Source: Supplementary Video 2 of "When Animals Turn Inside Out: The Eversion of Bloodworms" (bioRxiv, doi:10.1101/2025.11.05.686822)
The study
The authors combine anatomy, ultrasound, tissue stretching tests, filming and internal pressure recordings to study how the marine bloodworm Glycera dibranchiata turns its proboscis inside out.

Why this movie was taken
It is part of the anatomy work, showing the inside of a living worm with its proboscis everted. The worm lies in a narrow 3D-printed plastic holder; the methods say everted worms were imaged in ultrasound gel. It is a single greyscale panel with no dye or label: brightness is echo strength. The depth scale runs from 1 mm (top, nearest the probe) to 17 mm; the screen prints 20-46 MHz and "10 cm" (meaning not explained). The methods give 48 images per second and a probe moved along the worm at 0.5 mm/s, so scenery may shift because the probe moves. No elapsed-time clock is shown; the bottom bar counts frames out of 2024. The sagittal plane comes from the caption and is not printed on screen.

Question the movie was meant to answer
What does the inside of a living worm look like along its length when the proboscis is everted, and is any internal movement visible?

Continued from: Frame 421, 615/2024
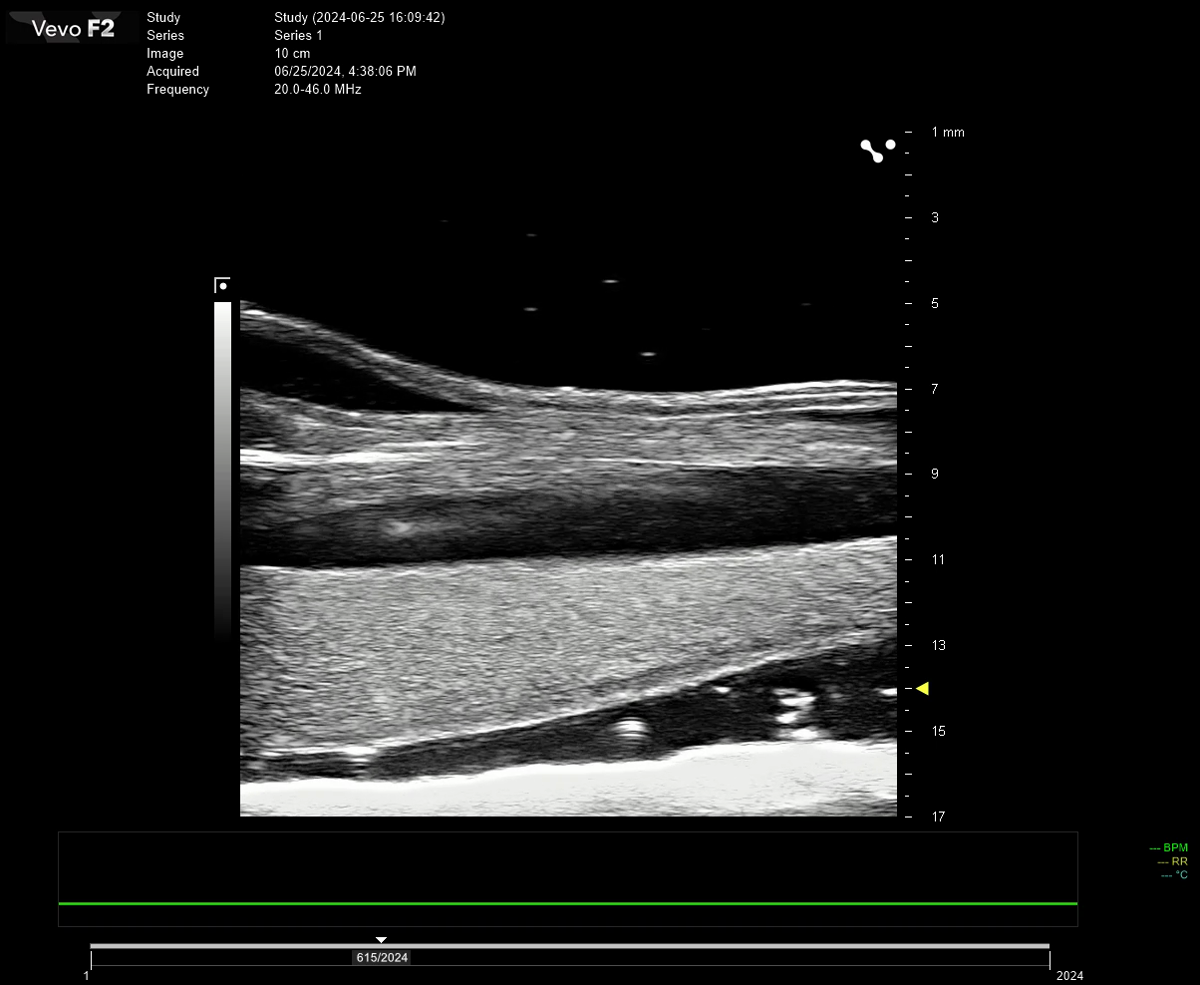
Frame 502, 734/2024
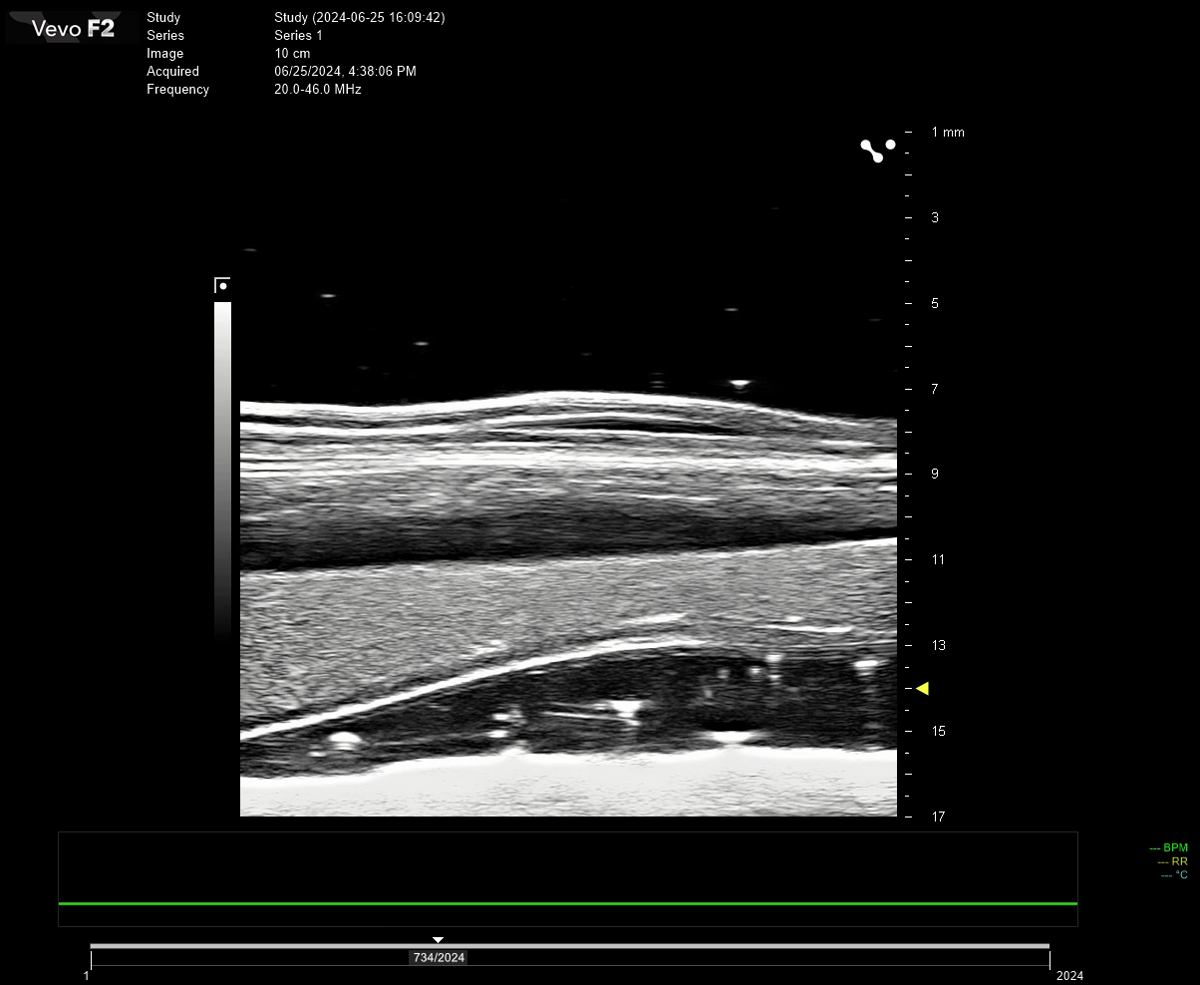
The worm appears to be letting its coelomocytes settle into a pool along the far side of the coelom behind the proboscis neck. While the animal slides past by about 6.7 mm, the echogenic layer's upper face stays straight and nearly parallel to the scan's travel, although the wall beneath it rises from about 15 to 13 mm. A muscle layer should follow its wall; sediment would level off. The top of the layer also keeps rearranging its speckle between images, more weakly toward the trunk, while the cord above and the floor below hold theirs. Together these make mobile cells much likelier than muscle, although the settling itself is inferred, not seen. The far wall now splits into parallel bright lines, supporting layered body wall.

On the near side, long bright strands at 8–9 mm probably belong to retractor muscle, gut or both. The dark slit above them closes at both ends, so my "reopening" coelomic space looks more like an isolated pocket.

Grey tissue now fills the upper part of the far channel where it was dark before. Because new strands appear alongside it, a sideways plane shift explains this better than contraction. The moving speckle shows no net direction.

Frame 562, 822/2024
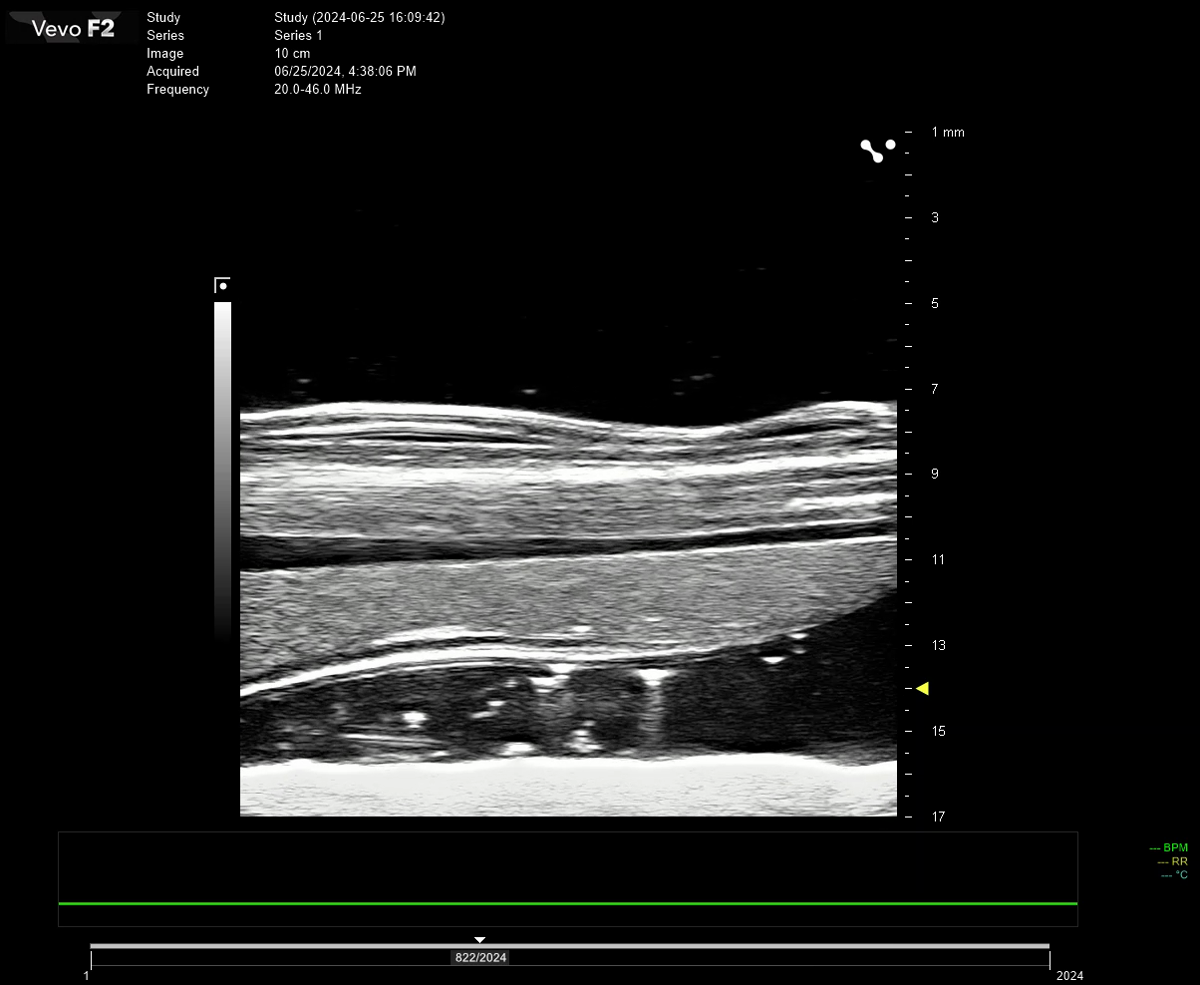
The worm's suspected coelomocyte pool thins toward the trunk as the far body wall rises. The animal slides past by about 5 mm, and the layer's upper face again stays straight while its floor climbs from about 14 to 12 mm, leaving barely 1.3 mm of speckle. That wedge again suits cells settled to a level, though muscle remains possible. The wall's bright line fades on the climb, probably because steep tissue reflects sound away from the probe.

The clear coelomic space shrinks to a slit near 10.3 mm beneath a sharp tissue margin, so gut or retractor muscle now lies almost against the pool. At matched points along the body, this margin lies about 0.3 mm closer to the pool than before. Real sagging could do that, but a sideways plane shift is as likely.

The dip in the near wall travels with the animal and the bubbles, so it is a fixed fold or slack, not a peristaltic wave. No flow is visible.

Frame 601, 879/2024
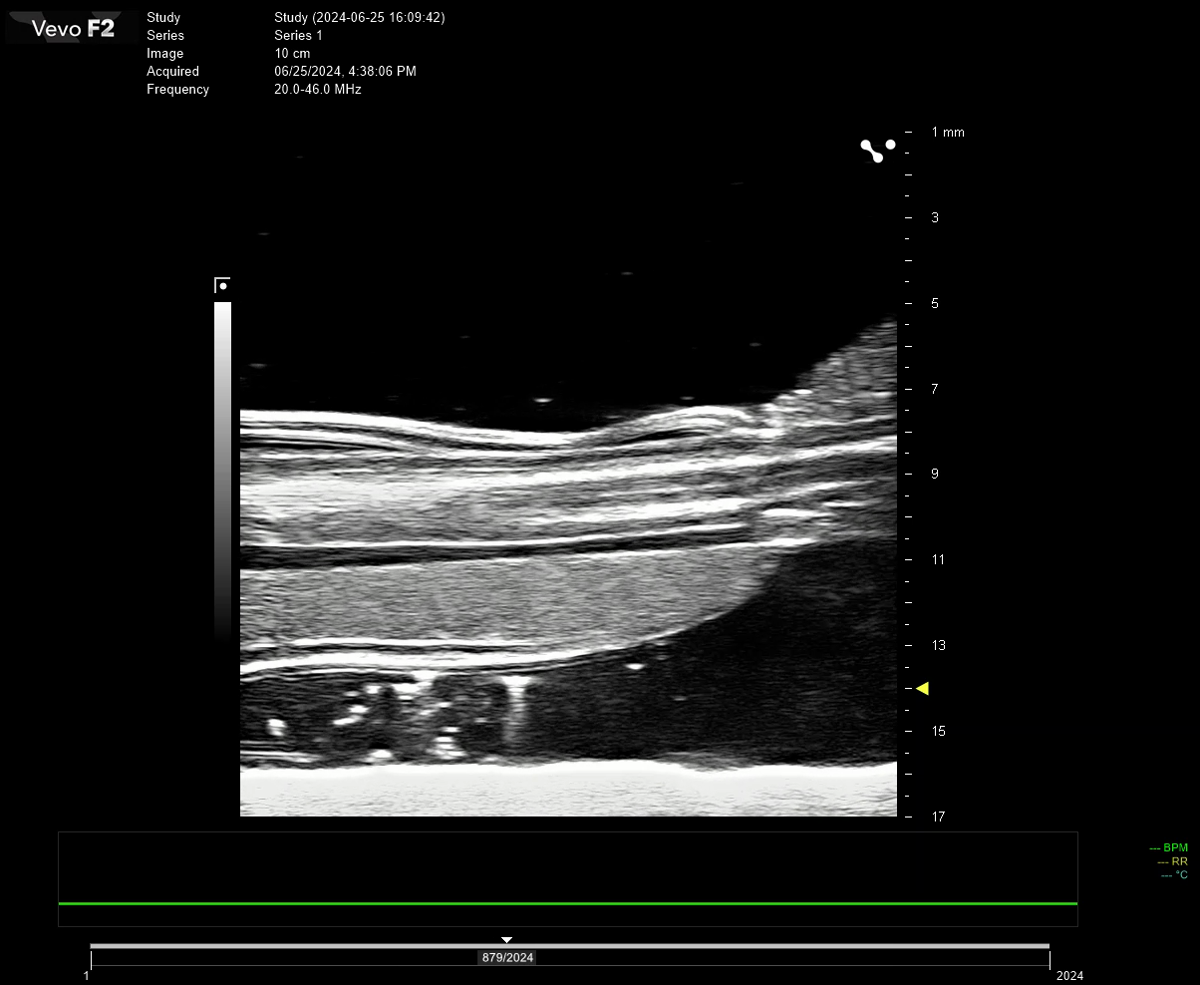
The worm's everted proboscis probably joins the trunk here, more than 3 cm behind the tip by summed shifts, so the tissue behind the "neck" that I placed near the trunk was still proboscis. The far wall curves up into a rounded end near 10.7 mm, as expected where everted lining turns back at the mouth. On the near side, grainy tissue rises in small steps from 7.3 to 5.3 mm, probably annulated head or first trunk segments. Long internal strands cross between them, fitting retractor muscle or gut linking proboscis to trunk.

The clear far-side slit ends bluntly at about 10.2 mm, so this plane no longer shows it as an open coelomic route; a connection may lie to one side. The speckled layer also ends in the rounded pouch, so its suspected coelomocytes seem to collect against the proboscis base. Its upper face looks tilted, but stationary gel bubbles drop by a similar amount, about 1 mm, as they cross the view. The scan therefore supplies the tilt, and the layer is nearly level, as sediment should be.

Wall dip and bubbles shift together by about 3.1 mm, with no contraction or clear flow.

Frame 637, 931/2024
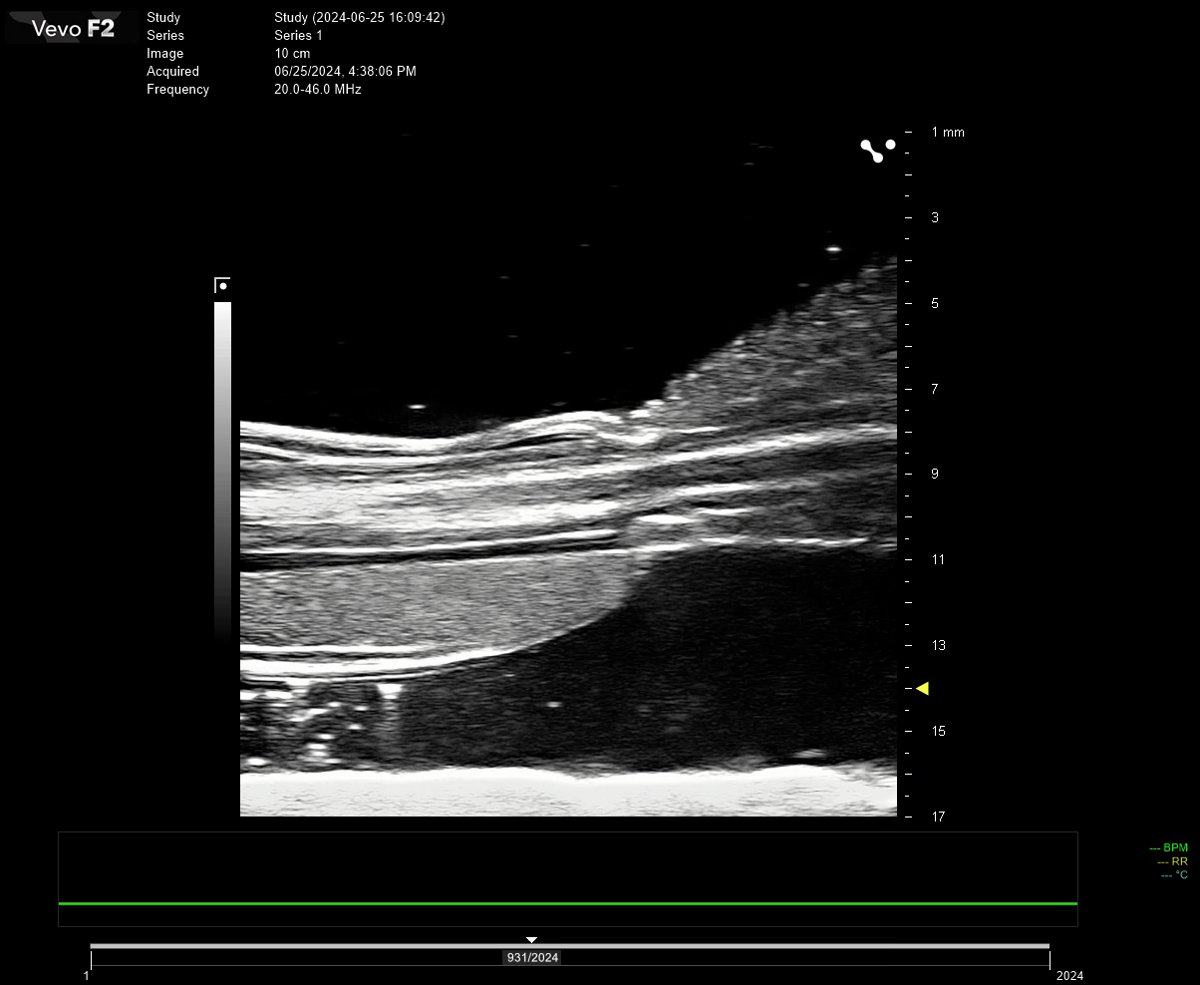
The bloodworm's everted proboscis appears to pass through a tight ring of tissue, probably the mouth, which supports the earlier junction reading. The smooth, layered near wall ends in a small curled fold beside the first grainy tissue, as expected where everted lining turns back to meet the outer body wall. Behind it, grainy tissue climbs steeply from about 7.5 to 4 mm deep with a finely stepped surface, fitting an annulated prostomium or first trunk segments.

The proboscis is nearly 6 mm deep just ahead, but only about 3 mm of tissue separates the near fold from the far pouch's inner corner. Long strands cross this waist, so retractor muscle, gut or both probably share the passage with any coelomic fluid. An off-centre plane could hide a wider opening. Deeper strands fade within the trunk, perhaps because the thick tissue above absorbs sound.

The fold, pouch end and gel bubbles all shift together by about 3 mm, with no detectable contraction or flow.

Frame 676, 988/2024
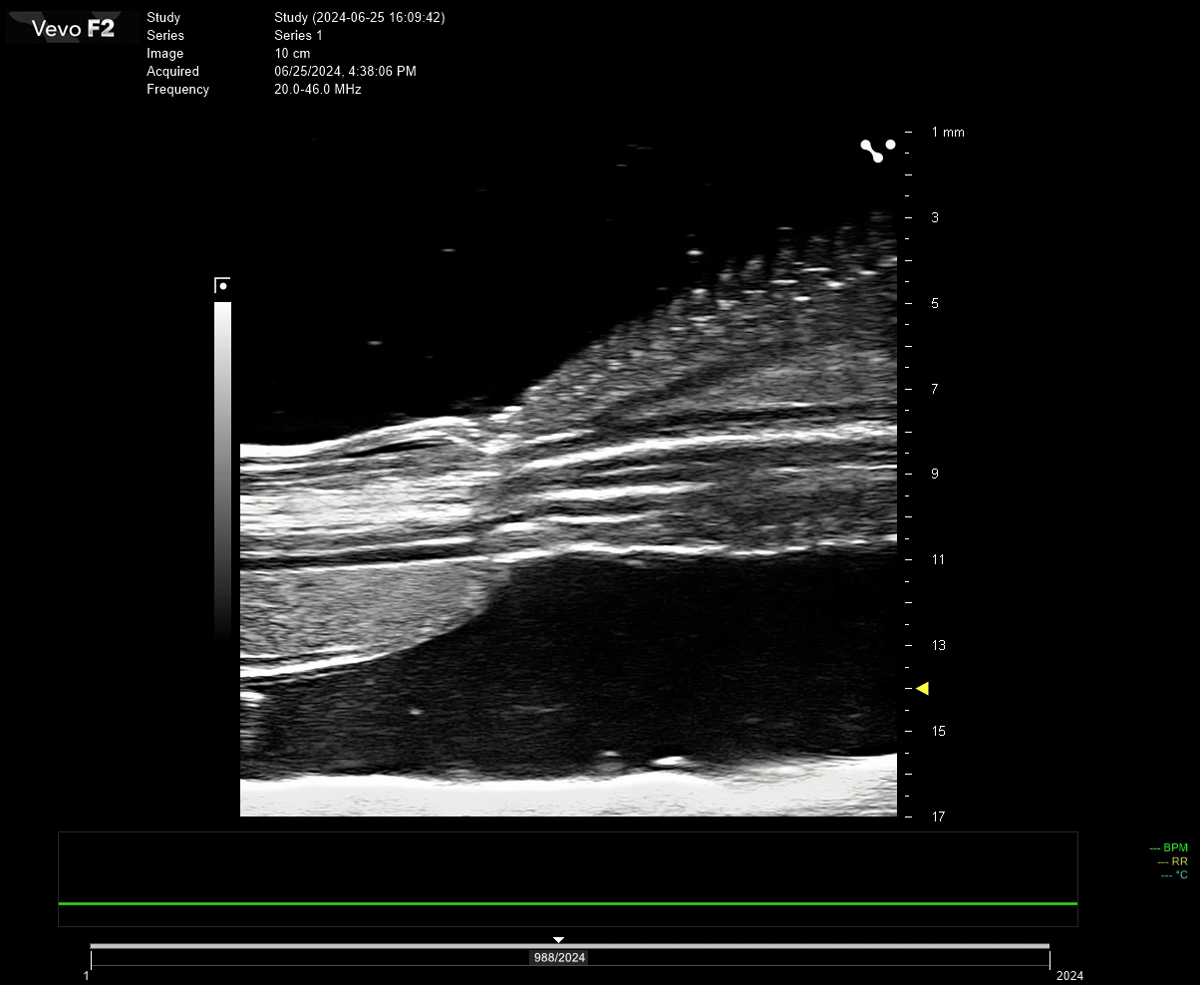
The bloodworm's trunk now shows repeated external relief, which strengthens the reading that the mouth lies just ahead. Finger-like projections, roughly 0.7 mm apart, rise along the outer edge of the grainy tissue with rows of bright flecks beneath. They are probably parapodia, or annuli of the first segments; a truly midline plane should mostly miss the paired parapodia, so the cut may lie slightly to one side. The far margin near 10.7 mm breaks into short bright dashes, perhaps the same annulation.

Beneath the projections, dark bands fan back from the fold between tissue layers, fitting diverging muscle bundles or narrow coelomic spaces. The strand near 8 mm continues past the mouth, as retractor muscle or gut should. A dim strip below the fold interrupts the other strands, but the fold's acoustic shadow could cause this, so it is weak evidence for a tight ring.

The fold, pouch and bubbles shift together by about 3.2 mm: no contraction or flow is detectable.

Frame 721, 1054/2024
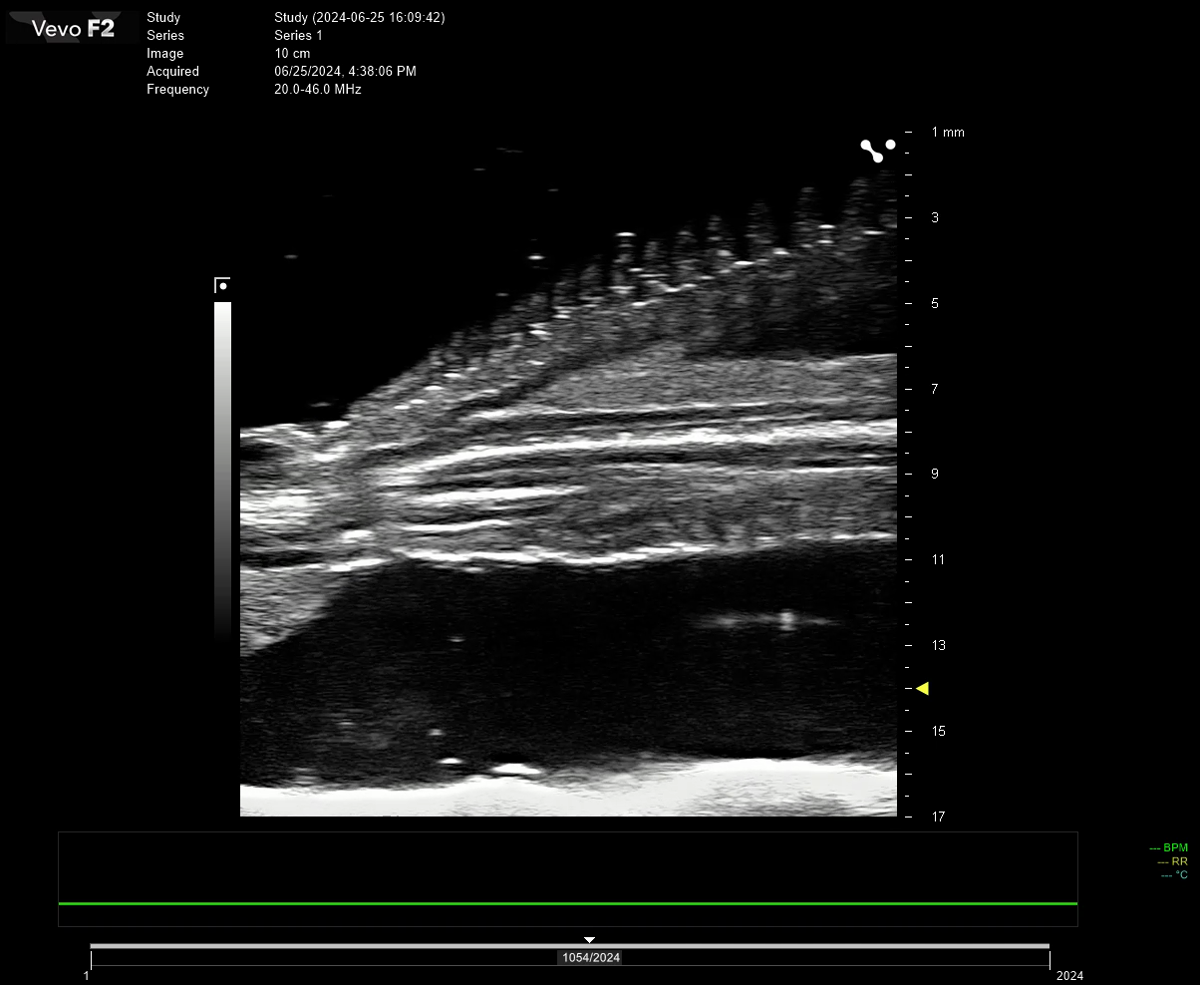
The worm's trunk now opens out behind the mouth, probably into its coelom. A dark wedge widens between the near body wall and the internal tissues, until about 2 mm of weak echo separates them. This could be coelomic fluid, but thick longitudinal muscle, or shadows cast by the wall's ridges, could look as dark.

The grainy tissue beneath it keeps a straight, nearly level top near 6.2 mm while the outer wall climbs to about 3.5 mm. That would suit coelomocytes settled on the gut or retractor strands, although a muscle sheet running along the body remains possible.

The projections grow taller and stand about 1 mm apart trunkward, fitting parapodia or annuli of enlarging segments; fine banding along the far wall suggests matching annulation. Two long strands at 8 and 9 mm continue into the trunk, perhaps gut walls or retractors, while deeper ones end or leave the plane.

Fold, projections and gel bubbles shift together by about 3.6 mm, with no distinct contraction or flow.

